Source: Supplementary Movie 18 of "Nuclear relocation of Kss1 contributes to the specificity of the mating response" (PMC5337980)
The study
The author films living budding yeast (W303 background) to follow where Kss1 is in the cell, and compares strains with and without the related MAP kinase Fus3, carrying either normal Kss1 or Kss1 with two added nuclear localization sequences.

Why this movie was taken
It is one of four strains compared for their response to pheromone. This strain lacks Fus3 (fus3∆) and has normal Kss1. Saturating α-factor (1 µM) is added at time 0. Three panels show the same field: left, brightfield; middle, red, Kss1 tagged with Cherry; right, yellow, qVenus made from the FIG1 promoter, a reporter of mating gene expression. Display ranges are fixed (red 100-1,500; yellow 100-10,000). Widefield microscope, 40x oil objective, 30 °C. 30 frames; the printed clock runs from -10 to +280 min, so about 10 min per frame. No scale bar is visible in the frames shown.

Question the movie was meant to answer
How do cell shape, budding, Kss1 signal and the FIG1 reporter behave over time in these cells before and after pheromone is added?

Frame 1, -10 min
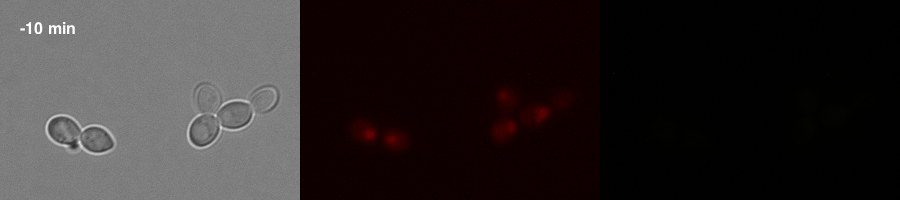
These are haploid budding yeast about to be given saturating mating pheromone. In work on wild-type cells, α-factor binds the receptor Ste2, and the freed Gβγ recruits the scaffold Ste5, so that Ste11 activates Ste7, which activates two MAP kinases, Fus3 and Kss1 [PMC4521377]. These relieve repression of the transcription factor Ste12, which switches on mating genes such as FIG1. Fus3 is also the main kinase that acts through Far1 to arrest cells in G1 and helps direct growth into a mating projection. Inactive Kss1 can itself help repress Ste12. With Fus3 deleted, this strain tests how much of the response Kss1 can carry alone: transcription, arrest and shape.

Before pheromone, the cells look like an ordinary proliferating population. They are mostly ovals, joined as a pair and a group of four, as expected from recent budding. A tiny dark body at the edge of the pair's first cell, by its junction with the second, is probably an emerging bud. The second cell tapers toward its free end, so a slightly pointed shape does not by itself mean a pheromone response here. Kss1-Cherry is concentrated in one rounded region in most cells, probably the nucleus (no nuclear marker is shown), with a weaker cytoplasmic pool. The outermost cell of the group is dimmer with no clear spot, perhaps because it sits out of focus. FIG1-qVenus is barely detectable, so the mating program is essentially off even though Kss1 already appears nuclear.

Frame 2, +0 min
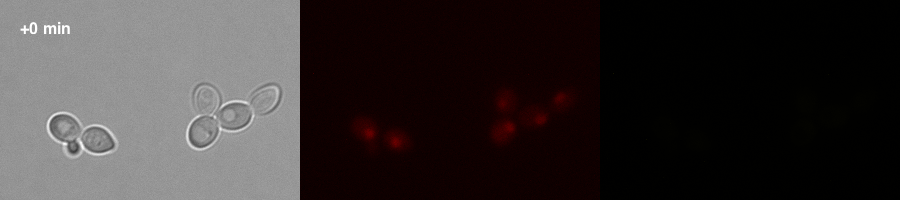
The cells are still proliferating: pheromone is only now being added, so these changes come from the ongoing cell cycle. The small bud on the pair's first cell has become a distinct round body with a narrow attachment, and it holds only weak, diffuse Kss1-Cherry, as expected before it receives a nucleus. In fus3∆ cells, whether budding continues after α-factor will show how well Kss1 alone supports arrest.

The outermost cell of the group now has a distinct Kss1-Cherry spot, while the spot in the adjoining cell is weaker. A change of focus could explain this, but the outermost cell may instead be a large bud that has just received a nucleus from its mother by mitosis. Without a nuclear marker the two cannot be separated.

Elsewhere Kss1 remains concentrated in its probable nuclear spot, and FIG1-qVenus remains barely detectable, giving the uninduced baseline.

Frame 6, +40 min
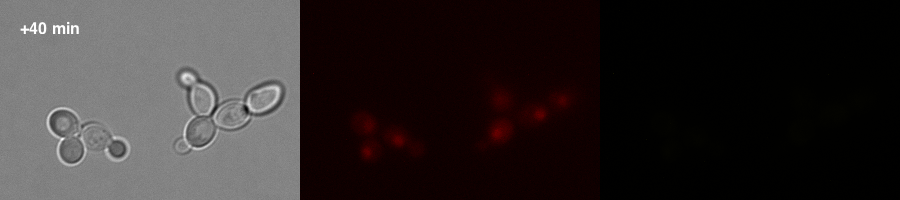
The cells are still cycling 40 min after α-factor, with no visible mating response. Three cells put out new buds after the addition: first the second cell of the pair, from its tapered end at about +10 min, then two cells of the group by +20 to +30 min. Their round shape and narrow necks mark them as buds rather than mating projections. Cells already past Start, the commitment point in late G1, normally finish their cycle despite pheromone, so this does not yet show that Kss1 fails to arrest them. The group's other two cells have no clear bud, but a small dark body appears at their junction at +40 min and may be one starting.

The first cell's bud has grown nearly to mother size, and a Kss1-Cherry spot appeared in it by +30 to +40 min, consistent with receiving a nucleus at mitosis. Over the same time the first cell's own spot fades to a little over half its starting brightness, although the cell outline stays in focus. Nuclear division, a nucleus lying above or below focus, or pheromone-driven loss of nuclear Kss1 could each explain that. The newest buds have at most faint, diffuse Kss1, as expected before nuclear entry.

FIG1-qVenus remains near baseline: induction is weak or late, or the qVenus has not yet accumulated.

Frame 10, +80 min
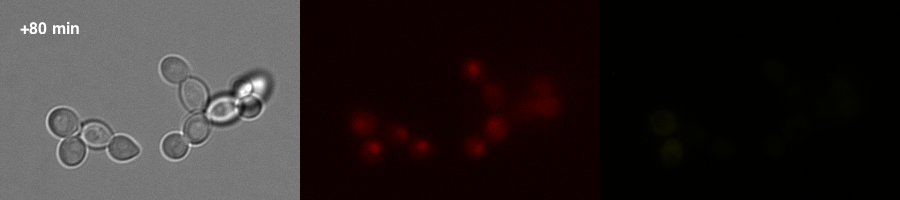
The cells have now split by cell-cycle stage. FIG1-qVenus rises weakly from about +50 to +60 min, clearest in the pair's first cell and its former bud, which have finished dividing and not rebudded. This fits G1 arrest with Kss1 driving transcription alone. The cycling cells remain fainter: in other work, cells that have entered S phase become refractory to the signal [PMC4521377], because G1 cyclin-Cdc28 blocks Ste5 recruitment after Start.

The three buds complete growth and probably mitosis: Kss1-Cherry stretches toward the pair's newer bud at +70 min, then forms separate spots in mother and bud by +80. Spots also appear in the group's two buds. The pair's newer bud became pointed by +70, before its spot appeared; this may be early pheromone-polarized growth or apical bud growth. In the first cell, Kss1 stays weakly concentrated through +80 although its daughter keeps a clear spot, so its nucleus either lies out of focus or holds less Kss1.

The group's two remaining cells also bud from about +40 to +50 min, though overlap obscures which bud belongs to which. They were therefore not arrested at the start. Such late budding hints at incomplete arrest without Fus3, but these cells too may already have passed Start.

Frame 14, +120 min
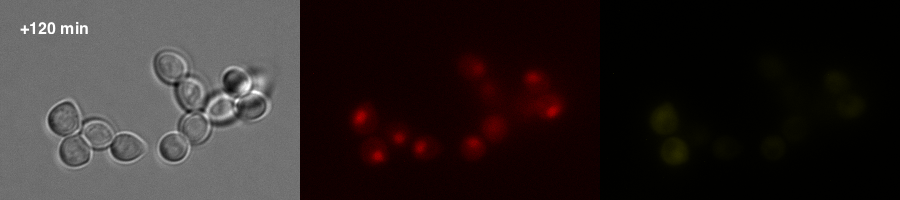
The cells now look arrested and are starting to polarize, so Kss1 without Fus3 seems able to support part of the mating response, though slowly. No new bud is evident over these 40 min, and the pair's first cell and its former bud have stayed unbudded since dividing, longer than cycling cells usually wait. The late buds may therefore have come from cells already past Start.

In the first cell, Kss1-Cherry gathers again into a sharp spot at +90 to +100 min, nearly twice as bright as at +80, and keeps brightening. The cell, round at +80, then grows an angular corner by +110 to +120, either an early mating projection or the start of a bud. The former bud also becomes slightly angular. The pair's newer bud keeps its point after receiving its Kss1-Cherry spot. That suits pheromone-polarized growth, but an untreated cell of the pair was similarly tapered, so shape alone does not settle it.

FIG1-qVenus climbs steadily in the first cell and former bud, to two or three times its +80 level, then more weakly in the group's two latest buds, now its outer overlapping cells, and in the lower of its earlier buds, while several older cells stay dim. Kss1 spots appear in those overlapping cells at about +90 and +110, probably nuclei arriving at mitosis, although focus may help. In their neighbour, the lower group cell that budded at +20, Kss1 has become almost diffuse.

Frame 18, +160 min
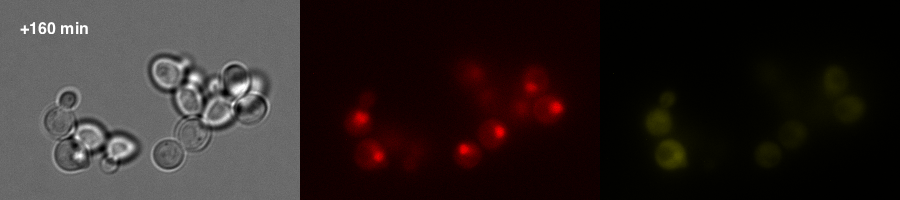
The arrest is now failing in some cells: they return to budding with the mating program partly on. The pair's first cell extends its angular tip at +130 min, and by +140 to +160 this has become a round bud on a narrow neck, so any mating projection there was at most short-lived. The pair's pointed newer bud swells at its side from +130 to +140, away from its point, and carries a small round bud there by +150. In the group, blurred round bodies appear and grow on one of the upper cells from +140, beside the upper overlapping cell from +150 and on the upper cell's own daughter at +160. They are probably further buds.

Probably Kss1 alone holds Far1-dependent inhibition of G1 cyclin-Cdc28 too weakly, so cells pass Start after a delay. Loss of α-factor to the protease Bar1, if present, could also explain this.

The former bud stays unbudded, becomes pointed at one corner and has the brightest FIG1-qVenus. The budding first cell keeps its qVenus, perhaps largely from earlier synthesis. In the lower group cell, Kss1-Cherry changes from almost diffuse to a bright spot between +130 and +160, more than doubling at its peak while the cell outline stays in focus. Kss1 has probably built up in its nucleus again, though a nucleus moving into focus is not excluded. Total Kss1-Cherry also rises in the sharply focused cells.

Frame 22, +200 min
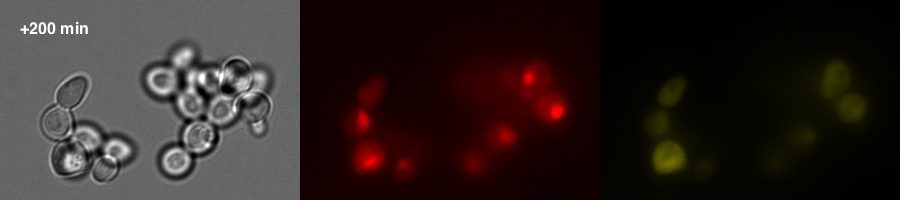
The population keeps leaking out of arrest, because several cells now carry buds through to late stages in α-factor while FIG1-qVenus persists. The bud on the pair's first cell lengthens steadily from a small sphere into a tapered oval, containing only diffuse Kss1-Cherry. The pointed cell's side bud also enlarges and gains a Kss1-Cherry spot by +200 min, probably a nucleus delivered by mitosis. The round bodies on the group's upper cells enlarge together, as growing buds would. In the lower of the group's overlapping outer cells, the spot moves at about +180 toward the site where a new bud is clear at +190 min, fitting nuclear movement toward the neck.

The elongated bud may reflect prolonged apical growth. In other work, pheromone-activated Fus3 blocks filamentous growth by down-regulating Kss1 and Tec1 [PMC4671653], so losing Fus3 could let Kss1 switch on filamentation genes, but one bud cannot show that here.

FIG1-qVenus is still highest in the unbudded former bud, where it rises by about half. It rises by about two thirds in both overlapping cells, including the one that buds, and falls slightly in the budding first cell. Single cells therefore differ in response, and induction and budding can occur together. The fading Kss1 and qVenus in the group's two lowest cells follow their loss of focus.

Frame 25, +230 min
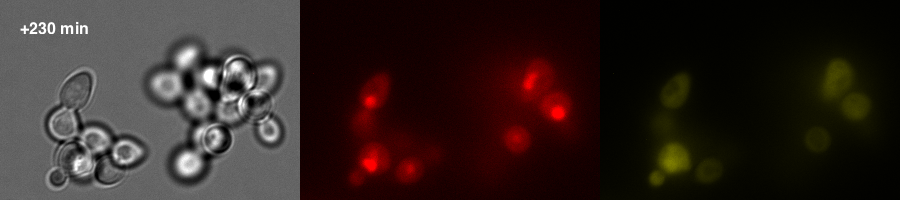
The arrest now breaks even in the strongest responder. The pair's former bud, unbudded for about 2.5 h since its division, pushes out a small bump at +210 min, and by +230 this is a round bud on a narrow neck. High FIG1 output therefore did not ensure lasting arrest. The new bud is bright in qVenus, probably mostly protein made earlier that flowed in from the mother, and its Kss1-Cherry is still diffuse. It emerges from a corner that had sharpened only recently, across a flat face from the corner that stayed pointed from about +130 to +180. Budding therefore did not simply reuse the site that had been polarized longest; the polarity site probably moved, as it can in other yeast exposed to pheromone [PMC10569529].

The first cell's elongated bud seems to be receiving its nucleus: Kss1-Cherry sits near the neck, stretches across it at +220, then forms a spot in the bud at +230. The mother's spot fades, perhaps because its nucleus left focus.

In the group, a round body with diffuse Kss1 enlarges over one lower cell, probably a bud growing toward the objective. The lower overlapping cell's bud also enlarges, while the mother's Kss1 spot stays near the neck. In the upper overlapping cell the spot stretches lengthwise without separating into two. Elsewhere FIG1-qVenus changes little, without clear new induction.

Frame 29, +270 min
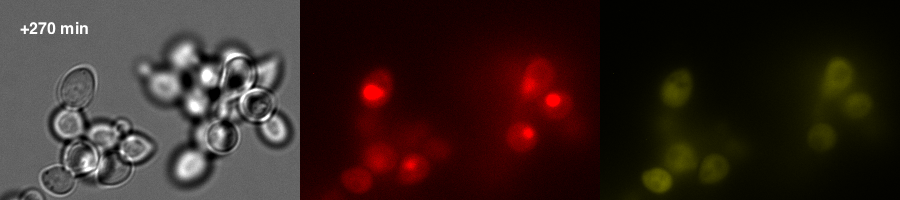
The population is back in division after α-factor was added at a saturating dose, so Kss1 without Fus3 delays the cycle here but does not hold it. The former bud's new bud grows within 40 min to nearly its mother's size. Kss1-Cherry stays diffuse in it, while the mother's spot, first near the neck, fades by +260 to +270 min. That could be nuclear movement out of focus or real Kss1 loss from the nucleus. The bud is now brighter in FIG1-qVenus than its dimming mother, probably through inherited protein, though focus may contribute.

New buds also appear at +260 to +270. The pair's second cell grows a small tip at +250 that is a round bud by +270, and another forms at the tip of a blurred cell in the group.

Kss1-Cherry marks nuclei in young cells too. In the first cell's elongated bud the spot brightens to the display's upper limit and moves inward from the neck, probably as its new nucleus accumulates Kss1. The body growing over the lower group cell gains a bright spot at +240 and keeps it, so it is probably a bud that has received a nucleus. In the lower overlapping cell, the spot leaves the neck, fitting a mother nucleus withdrawing after mitosis. FIG1-qVenus shows no general new rise.

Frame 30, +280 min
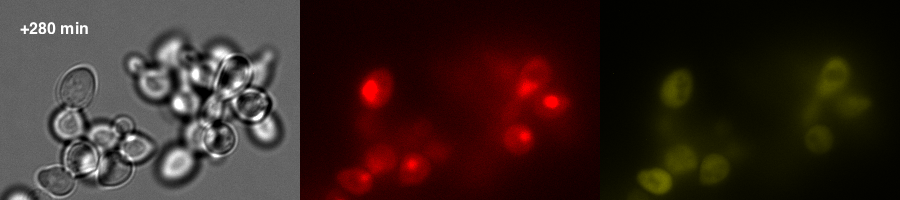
The cells are still cycling in the last frame rather than returning to arrest. The bud on the former bud, filled with diffuse Kss1-Cherry at +270 min, now contains a brighter spot near its neck and is slightly longer. It has probably just received a nucleus at mitosis. This favours nuclear movement over real loss of nuclear Kss1 as the reason its mother's spot faded, although that spot has not returned.

In the group, a long body joined to one end of the large oval upper overlapping cell has become clearer, with a Kss1-Cherry spot by the junction and moderate FIG1-qVenus in the body. It is probably a bud awaiting its nucleus, but the group has shifted in focus, so it may not be new. A blurred outer cell that had drawn out a narrow tip at +270 now ends in a small round knob, probably one more new bud.

Kss1-Cherry stays strongly concentrated in the first cell's elongated bud, and FIG1-qVenus shows no general rise. In these cells, Kss1 without Fus3 has supported uneven transcription and temporary arrest. One cell has kept a blunt point, but no long mating projection is clear.

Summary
Pheromone signalling normally activates Fus3 and Kss1, which drive Ste12-dependent transcription; Fus3 also promotes G1 arrest through Far1. Here Kss1 acts without Fus3. At -10 min the cells were mostly ovals, one already with a tiny bud, with Kss1-Cherry in probable nuclear spots and almost no FIG1-qVenus. After α-factor, cells still budded at about +10 to +50 min, many probably already past Start. FIG1-qVenus rose weakly from +50 to +60 min and unevenly thereafter, strongest in the pair's former bud. Around +80 to +120 min, budding paused and a few cells became angular or pointed. From +130 to +160 min, budding resumed: the first cell's angular tip became a round bud that later elongated, and buds grew on several group cells. The former bud began budding at about +210 min, from a different corner than the one long pointed. Kss1-Cherry spots entered several buds, as expected for nuclei segregating at mitosis, and cells were still cycling at +280 min. Probably Kss1 restrained G1 cyclin-Cdc28 only temporarily. Pheromone loss is not excluded, but in the paper's matched Fus3-containing movie (Movie 16) cells form projections by about +60 to +70 min and show no such return to budding through +280.

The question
The movie answers it in outline. Cell shape remained mostly oval, with transient or blunt points but no long projection. Budding continued early (+40), paused (+80 to +120), then resumed (+160, +230, +280). Kss1-Cherry stayed concentrated in probable nuclei of most cells, moved into buds, and became generally brighter than at -10. There was no synchronous pheromone-triggered relocation, but two mother cells lost much of their spot after dividing and regained it before budding again. FIG1-qVenus was near baseline at -10 and +40, evident in a subset by +160, and persisted to +280 without a uniform late rise; the brightest reporter signal at +170 was about half that in Movie 16. Reporter level did not reliably predict arrest: a dim group cell also stayed unbudded for about two hours. Few starting cells, focus drift, crowding and no nuclear marker limit the reading.

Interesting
1. Kss1-Cherry brightens strongly at a fixed display range: average signal in the first cell and the lower group cell rises more than 2.5-fold by +160, and several spots later reach the display's limit. In Movie 16 the brightest signal rises much less. Without Fus3, pheromone may raise Kss1 abundance, or stable Cherry may accumulate in thicker cells. I am fairly sure of the rise, but not of its cause. Z-stacks with mock treatment, a constitutive Cherry control and immunoblots would test it.

2. Nuclear Kss1 seems to dip and return in two mothers. In the first cell the spot fell from about three times to twice the dimmer part of the cell by +40 to +80, then recovered at +90. In the lower group cell it nearly vanished at +90 to +120 and returned by +160. Active Kss1 may leave the nucleus in G1 and return as signalling weakens, or each nucleus may have left focus after mitosis. Confidence is low to moderate; a nuclear marker, Z-stacks and a MAPK activity sensor would decide.

3. The first cell's bud became elongated. Kss1 may promote filament-like growth through Tec1, which pheromone-activated Fus3 normally counteracts together with Kss1 itself [PMC4671653], or mitotic entry may be delayed. The shape is clear; the mechanism is speculative. Its bright Kss1 spot is not unique, since one group cell is as bright. Testing tec1∆ and swe1∆ with nuclear and septin markers would help.

